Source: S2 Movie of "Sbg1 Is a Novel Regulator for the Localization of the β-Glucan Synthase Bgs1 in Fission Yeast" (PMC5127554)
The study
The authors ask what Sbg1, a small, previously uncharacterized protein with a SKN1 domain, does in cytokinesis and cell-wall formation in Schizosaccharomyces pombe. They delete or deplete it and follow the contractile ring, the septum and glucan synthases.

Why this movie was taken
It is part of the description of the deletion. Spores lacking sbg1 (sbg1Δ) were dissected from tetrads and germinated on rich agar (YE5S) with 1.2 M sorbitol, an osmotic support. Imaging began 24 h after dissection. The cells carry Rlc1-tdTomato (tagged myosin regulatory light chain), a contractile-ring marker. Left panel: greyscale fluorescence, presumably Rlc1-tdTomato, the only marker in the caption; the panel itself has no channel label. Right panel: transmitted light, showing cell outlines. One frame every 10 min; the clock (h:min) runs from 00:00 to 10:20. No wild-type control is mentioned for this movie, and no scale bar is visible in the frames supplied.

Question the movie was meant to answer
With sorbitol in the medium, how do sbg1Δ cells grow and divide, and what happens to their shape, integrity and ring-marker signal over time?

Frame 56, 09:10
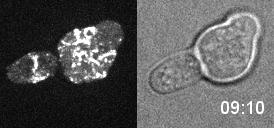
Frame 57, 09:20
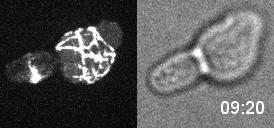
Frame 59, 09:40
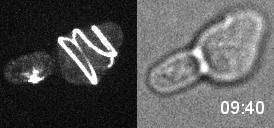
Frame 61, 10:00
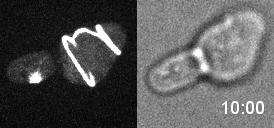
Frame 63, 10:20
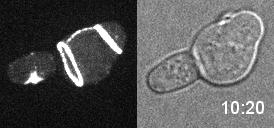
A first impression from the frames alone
One actomyosin net coarsens through a zigzag cable into two linked rings that move apart. Seen: Rlc1 goes from mesh (09:10) to polygonal net (09:20), to a zigzag of thick parallel cables (09:40), then two groups (10:00) and two rings joined by a thinning arc (10:20). The neck-side ring moves toward the neck and shortens, while the bar stays at the lobe base. Both end up away from the widest part of the cell. Known: rings without septum anchorage slide, including in sbg1 mutants. Inference: a continuous cable under tension may become unstable on the widest part of the cell and split toward the two narrower ends, so ring number would be set by mechanics and shape rather than by division-plane cues. The sibling pair mentioned in the summary also resolves spiral cables into two rings, so this may be a repeatable route.

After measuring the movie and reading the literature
One tangled division ring becomes two separating rings
In one swollen fission yeast cell lacking Sbg1, a mesh of the contractile-ring marker gathers into a zigzag and then into two rings that move apart while still joined by a thin strand; slipping and doubled rings are already known in such mutants, and whether cell shape, several nuclei or something else makes two rings could not be tested.

The tests that would decide the cause, nuclear or Mid1 position, 3D connectivity and tension, cannot be run on this movie, and movement apart of two rings was seen in one event only.

Fission yeast normally gathers a belt of myosin into one ring. In this cell lacking Sbg1, the rounder compartment had lost earlier cables when, at 09:10, Rlc1 reappeared as a broad mesh. Over 70 min it became a polygonal net, about three thick bands, a zigzag, then an open neck-side ring and a bar at the base of the new lobe, joined by a thin arc.

The sequence is real. The distance between bands rose from 29.5 to 44 px on every axis tried, with the cells registered. Signal between them fell from 36% to 8%. By centroid the neck-side ring moved 10-11 px and the lobe-side one about 4; by signal peaks the shares are 8 and 6 px, so which ring moves more is not firm. The neck-side chord shortened from 58 to 47-49 px; the lobe-side chord had no robust trend. Outer bands near both final places are present by 09:30, before the middle loop disappears.

One other event is comparable. In S6 Movie a large sbg1Δ compartment also goes from net to spiral to two bands, but they stay 29-35 px apart and then merge into an aster. An earlier cycle there gave one ring. S2B and S4A Figs each show one ring in a swollen compartment. Small compartments do not settle the role of size: in S6 one made a straight ring, in this movie one gathered into a spot.

My best account is a broad belt that fails to compact, followed by sliding of a weakly anchored ring. Belt, failed compaction and sliding are seen; weak anchorage, tension and cell-cycle state in this cell are inferred. The paper already shows single-ring sliding. The other 2016 Sbg1 study, the nearest work I opened, describes unravelling and intertwined double rings in sbg1 mutants and multinucleate sbg1Δ cells. Several nuclei could by themselves give two rings, and I could not see nuclei in the large compartments. Shape is known to guide rings in spheroplasts.

What remains as new is narrow: one swollen null cell in which a net becomes two linked rings that separate. I found no report of it, but it extends known phenotypes. A nuclear or Mid1 marker with 3D imaging would separate the explanations.

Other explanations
These overlap and are not exclusive.
1. Several nuclei, several rings. For: sbg1Δ cells go through several mitoses and 30% have more than 4 nuclei (PMC5066963); bands near both final planes exist by f58. Against: the bands are linked from the start, though two overlapping belts could also fuse. Test needed: nuclear marker. Tried on DIC and GFP-Bgs1, nuclei not resolvable. About 45% as a contributor.
2. One cable under tension splits on a bulge, so mechanics sets ring number (first reader). For: zigzag stage; the neck-side ring leaves the widest zone. Against: 0 of 1 other two-band events separates; outer bands precede loss of the middle; the lobe-side ring moves only 4 px by centroid and its chord has no robust change. Tests needed: 3D, laser cut, set shapes; none possible here. About 15%.
3. The lobe base holds the second band. For: the bar ends at the lobe base. Against: S6 makes two bands with neither at its side bulge. About 30% as a contributor; untested.
4. Projection of one tilted loop. Against: two bands 38-44 px apart over two frames, one visibly an open loop. About 3%.

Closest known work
Nearest: PMC5066963 (opened in passages; the other 2016 Sbg1 study). sbg1-3 cells have intertwined, twisted, double rings (ring does not constrict as a single unit in 29%); sbg1Δ rings disassemble and cells become swollen and multinucleate. It also cites pxl1Δ rings splitting in two and cps1-191 rings sliding. Same: gene, unresolved double rings, lost integrity and anchorage. Differs: ts mutant, closely spaced rings that constrict. Left as new: one instance, in a swollen null cell, of a net becoming two linked rings that separate by about 14 px.
PMC4489101 (opened in passages): CAR sliding in pxl1Δ and a role of Bgs1 in ring maintenance. Same: sliding without anchorage. Differs: no net to two distant rings in the passages read.
PMC5863765 (opened): in round spheroplasts bundles follow the path of least curvature, form an equatorial ring, then slide and disassemble. Same: shape guides rings. Differs: one ring, spheroplasts.
PMC5077295 (abstract only): curvature-induced expulsion of bundles during contraction. Differs: no ring doubling in the abstract.
PMC12132425 (abstract only): pmo25 rings slide and disintegrate.

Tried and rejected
Nuclear count from the transmitted-light panel and averaged GFP-Bgs1 of S6: a dark area is suggested only in the small S6 compartment; not testable in the large ones. Counting components and holes in thresholded pixels to prove one continuous cable: unreliable because saturation joins neighbours. S6 peak kymograph first read as two bands approaching; centroids show no steady change before collapse, so that reading is withdrawn. 'Compartment size explains failed compaction': weakened by the small compartment of this movie, which gathers into a spot. Literature searches for linked separating rings, spiral cables and ring number in multinucleate cells: no direct match.

